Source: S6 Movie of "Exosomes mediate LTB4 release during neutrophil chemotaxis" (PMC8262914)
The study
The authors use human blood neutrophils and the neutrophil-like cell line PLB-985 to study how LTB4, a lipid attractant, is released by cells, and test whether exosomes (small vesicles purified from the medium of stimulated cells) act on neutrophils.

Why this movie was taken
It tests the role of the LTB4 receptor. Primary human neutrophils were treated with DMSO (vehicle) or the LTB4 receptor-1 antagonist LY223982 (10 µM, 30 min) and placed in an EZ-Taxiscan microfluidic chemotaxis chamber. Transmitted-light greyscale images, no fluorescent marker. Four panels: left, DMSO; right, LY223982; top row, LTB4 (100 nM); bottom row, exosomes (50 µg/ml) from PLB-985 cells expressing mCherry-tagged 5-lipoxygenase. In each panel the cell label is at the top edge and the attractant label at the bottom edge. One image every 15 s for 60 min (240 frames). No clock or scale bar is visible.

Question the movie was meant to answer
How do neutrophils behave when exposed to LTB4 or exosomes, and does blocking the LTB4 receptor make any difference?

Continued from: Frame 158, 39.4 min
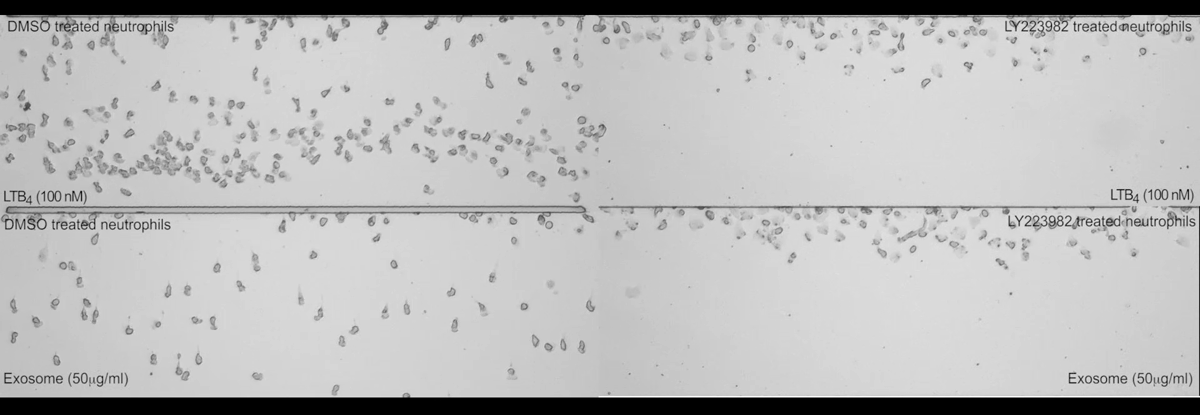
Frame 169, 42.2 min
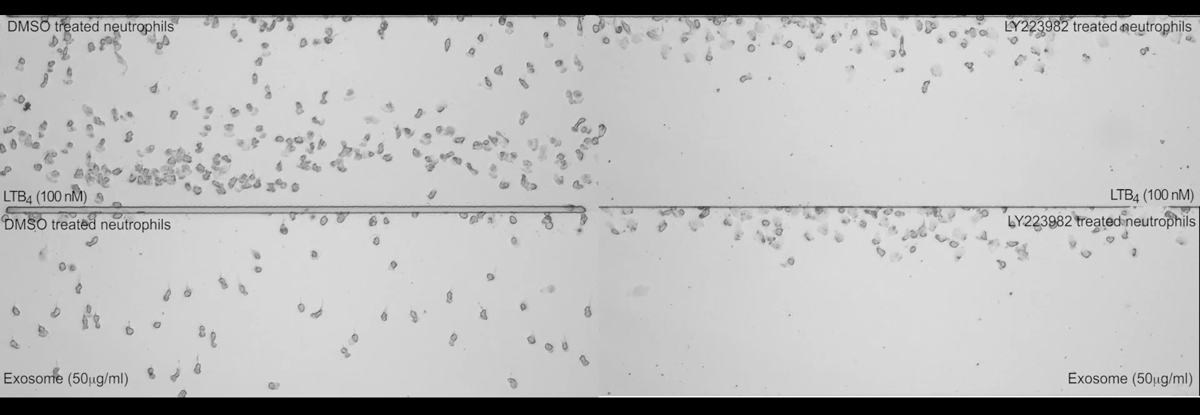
The DMSO-treated neutrophils facing exosomes show how rear adhesion can limit chemotaxis. One cell with a long tail loses most of it by about 40.4 min, rounds up and then inches toward the source. A nearby cell keeps its tail and barely advances, its body swinging sideways by 42.2 min as though an active front were pulling against a fixed rear. A third lengthens and shortens while gaining more ground. This supports slow rear release in some cells, though the first cell's modest gain suggests that release alone does not restore leader speed. Two touching followers separate by 40.4 min but hardly advance. Other cells reach the attractant edge or leave.

Facing LTB4, the dense part of the row stays crowded around 40–41 min, then loosens slightly as it creeps forward. Several neighbours line up along its front, so contact still does not abolish their heading.

LY223982-treated cells show no clear net advance. The isolated cell facing exosomes stays pale, fitting continued spreading.

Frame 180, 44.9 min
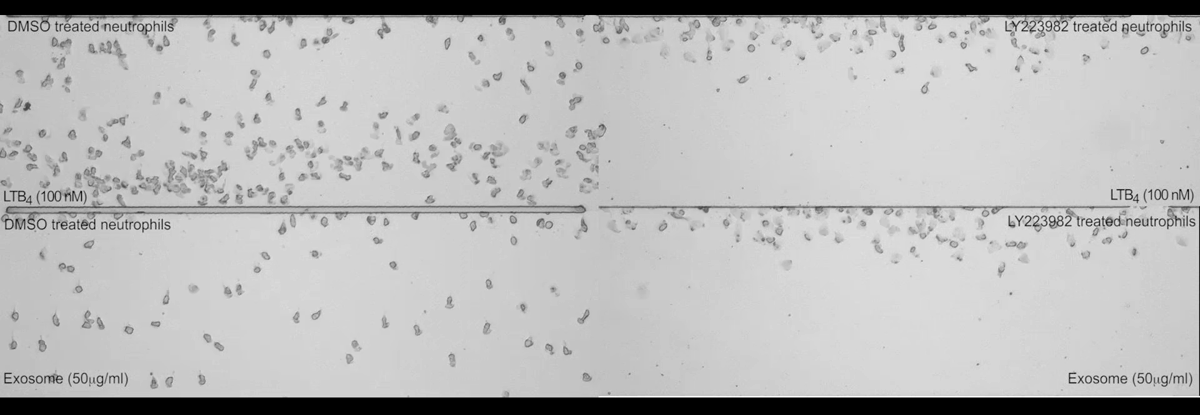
The DMSO-treated neutrophils facing exosomes show that losing directed progress need not mean poor rear release: one cell with only a short tail flattens into a pale disc by 43.2–43.7 min, stays in place, and starts to become compact again by 44.9 min. It probably lost a dominant front for a while and protruded actin all around. Nearby, a long-tailed cell draws in its rear by about 44.4 min and inches toward the source, while another keeps its tail and hardly moves, so tail retention still explains some slow cells.

Facing LTB4, the dense group bunches again, its outlines blurring around 44.4 min before loosening slightly. The cells along its front continue to the attractant edge, so arrival is now spreading from a few leaders to the row itself.

LY223982-treated cells show no clear net advance in either gradient; the isolated exosome-facing cell remains spread and faint.

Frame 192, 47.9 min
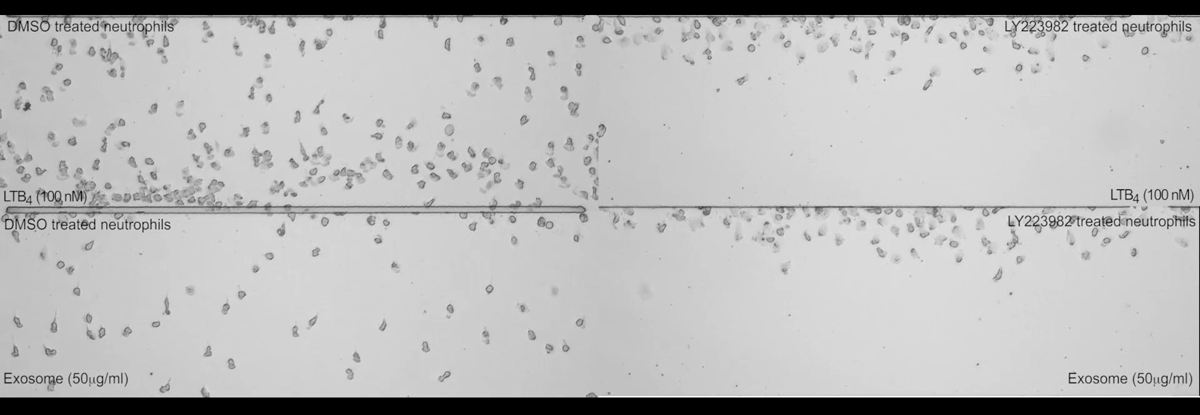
The neutrophils facing LTB4 now deliver the densest part of their row to the source. The DMSO group, still a deep, crowded wedge at 44.9 min, advances and thins into a line close along the attractant edge by 47.4–47.9 min, where many outlines become distinct again. Contact has therefore not trapped these cells. They probably collect here because crossing is slower than arrival, through crowding or a weaker directional cue near the source. Behind them, a small group tightens around 46.4 min and is still clustered at 47.9 min while moving forward, so gathering and chemotaxis can coexist.

Facing exosomes, one tailed DMSO cell stretches as its front advances from a nearly fixed rear, while a neighbour shortens its tail and gains more ground, again supporting rear release as a brake. Yet two cells without long tails hardly move and a pale, spread cell stays put, so weak or lost polarity probably stalls others.

LY223982-treated cells still make no clear net advance.

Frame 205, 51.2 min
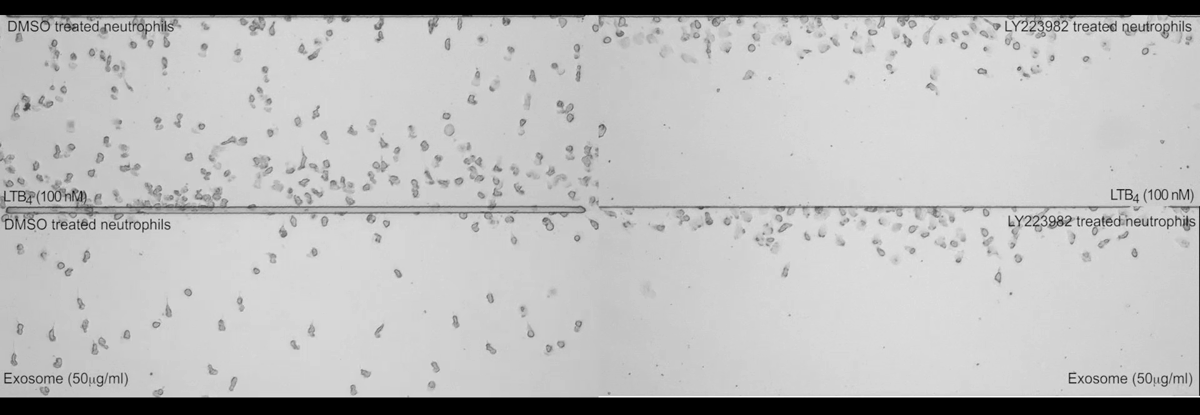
The DMSO-treated neutrophils facing LTB4 begin to clear the queue at the source: the dense line along the attractant edge thins a little and develops gaps, with dark bodies visible at the barrier, even as followers arrive. In this stretch cells probably cross slightly faster than they are replaced, so the crowding slowed passage without arresting it. Behind them, a small cluster opens into a short row, then partly regathers, and a long-tailed cell barely advances, again consistent with slow rear release.

Facing exosomes, the flattened DMSO cell contracts from a pale disc into a compact one between about 49.7 and 50.7 min but gains no ground. It can therefore still remodel its cytoskeleton, and compacting is not enough to restore a directed front. Nearby, an obliquely stretched cell draws in its rear, swings to point at the source and then moves toward it; several others advance or exit.

LY223982-treated cells show no clear net advance in either gradient.

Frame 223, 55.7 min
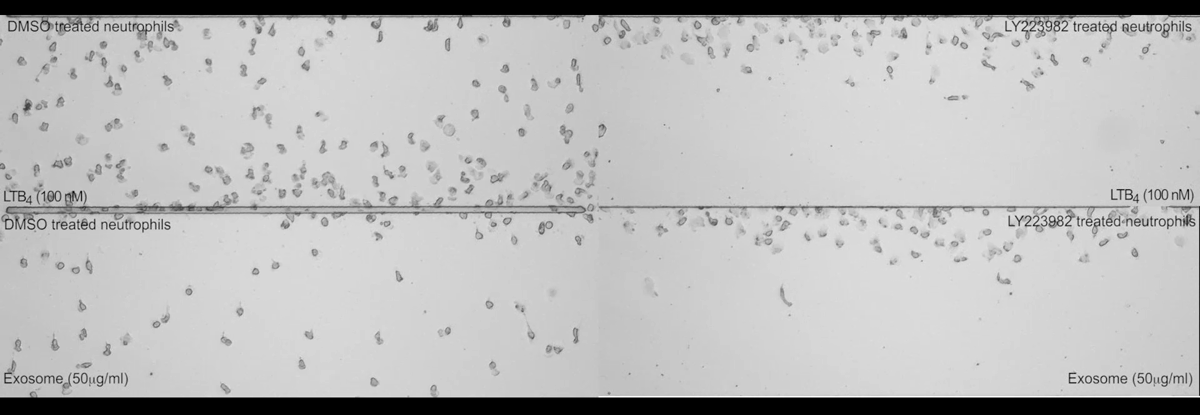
A few LY223982-treated neutrophils now polarise more strongly and crawl, which further weakens a general motility defect as the reason the others stay put. Facing exosomes, one treated cell stretches into a long, slightly curved shape from about 52.7 min, moves about a tenth of the channel toward the source and passes the stalled pale cell that had led. Facing LTB4, one treated cell also elongates, but travels largely sideways with a smaller gain. Incomplete BLT1 block, fading antagonist or random motility could explain these exceptions. Most of the treated population still makes no clear net advance, so BLT1-dependent attraction remains the simplest reading.

Among the DMSO-treated neutrophils, those facing LTB4 clear the densest part of the queue, which shrinks to a sparse line by 55.7 min with dark bodies remaining in the barrier. Elsewhere along the source edge cells become about twice as crowded as the rest of the band arrives, so arrival is shifting along the edge rather than ending. Behind them, small groups gather and shift as they move forward, so local contact still does not abolish heading. Facing exosomes, several cells near the source advance or exit while slow followers persist.

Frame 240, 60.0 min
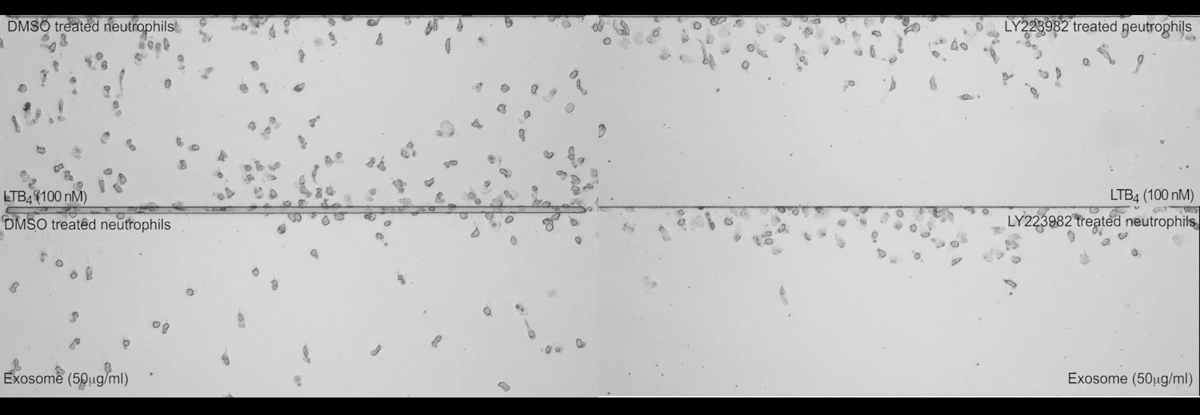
The LY223982-treated neutrophils end the hour without sustained chemotaxis. The foremost treated cell facing exosomes shortens by 56.5 min and later re-elongates in place with no further gain, so its earlier run was brief and persistence is poor. Facing LTB4, more treated cells than before stretch and some inch forward, the leading one still mostly sideways, yet none reaches mid-channel. They keep their ability to polarise, probably with too little BLT1 signal to hold a stable front. The late elongation could mark returning BLT1 signalling, but neutrophils facing plain buffer in a companion movie end the hour spread about as far, so unguided crawling is enough to explain the gains.

The DMSO-treated neutrophils still read both gradients. Facing LTB4, a crowded group near the source spreads out as its cells reach the edge, and a small cluster farther back opens into separate cells, so contact again proves temporary. Facing exosomes, several cells advance and a few exit, while one with a long tail barely moves.

Together this supports BLT1-dependent attraction to exosomes, consistent with LTB4 from the vesicles. Without an unrelated attractant, receptor specificity remains incompletely tested.

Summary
Neutrophils turn an attractant gradient into polarity; from other work, LTB4 acts through Gi-coupled BLT1 to favour actin growth in front and myosin II contraction behind. All four populations start at the loading edge (0 min). By 7.5 min DMSO-treated cells migrate toward both LTB4 and exosomes. Facing exosomes they disperse, and the leader crosses by 19.8 min while tailed or poorly polarised cells lag. Facing LTB4 more cells enter and advance as a crowded band, which keeps a steady pace of about 1.5–2% of the channel per minute while its clusters repeatedly form and dissolve. The first cell arrives at 31.9 min, and the densest part of the band reaches the source around 47 min, queues, then clears as arrival shifts along the edge. LY223982-treated cells seep a little off the edge early, then mostly stall, many pale and probably spread. One spread cell facing exosomes crawls about a quarter of the channel between 15 and 37 min, and after about 52 min several others elongate. None is past mid-channel at 60 min, against about half of the LTB4-facing and two-fifths of the exosome-facing DMSO cells still in view. BLT1 signalling therefore probably sustains directed migration toward both sources, while some capacity to crawl persists without it.

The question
Neutrophils migrate directionally toward both LTB4 and exosomes, and the BLT1 antagonist strongly reduces both responses. The movie answers this clearly. The contrast is already plain at 19.8 min, persists at 31.9 and 42.2 min, and remains at 60 min, when treated cells are still in the nearer half of the channel. In a companion movie, neutrophils facing plain buffer seep out about as far as the treated cells do here, so the antagonist seems to bring both responses close to the unstimulated level.

The mechanism is answered only partly by this movie. The shared block supports exosomes acting through BLT1, probably via LTB4 they carry or make, but it could also reflect LTB4 released by the responding neutrophils. Another companion movie favours the vesicles: exosomes from cells treated with MK886, which blocks leukotriene synthesis, draw far fewer cells past mid-channel. Earlier work likewise found LTB4 and its synthetic enzymes in neutrophil exosomes (PMC4711796). Crawling treated cells argue against a complete motility defect, but an unrelated attractant was not tested on them here.

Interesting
1. Clusters in the LTB4 band form and dissolve out of step (21.8–39.4 min) without losing heading or slowing the band. Local LTB4 relay or simple jamming could explain this. The behaviour is clear; its cause is uncertain. Test by varying cell density and inhibiting 5-lipoxygenase in the responding cells.

2. Exosome-facing cells split into fast leaders and slow followers, many with retained tails. Rear release may limit speed, as when ROCK or myosin IIA is inhibited in neutrophils (PMC9630475), but some tailless cells also stall (moderate confidence). Test by tracking speed against tail length while imaging myosin II and integrins. The band itself is not a signature of LTB4: in a companion movie the same LTB4 dose gave a dispersed pattern and fMLP a band, so matched cell numbers and measured gradients are needed before comparing attractants.

3. Many LY223982-treated cells look spread, and a few crawl, one of them while flattened. Adhesion and crawling may persist without enough BLT1 signal to hold a front, or the block may be incomplete or fade late (low to moderate confidence). Test with fresh antagonist, BLT1-knockout neutrophil-like cells and an unrelated attractant such as C5a.

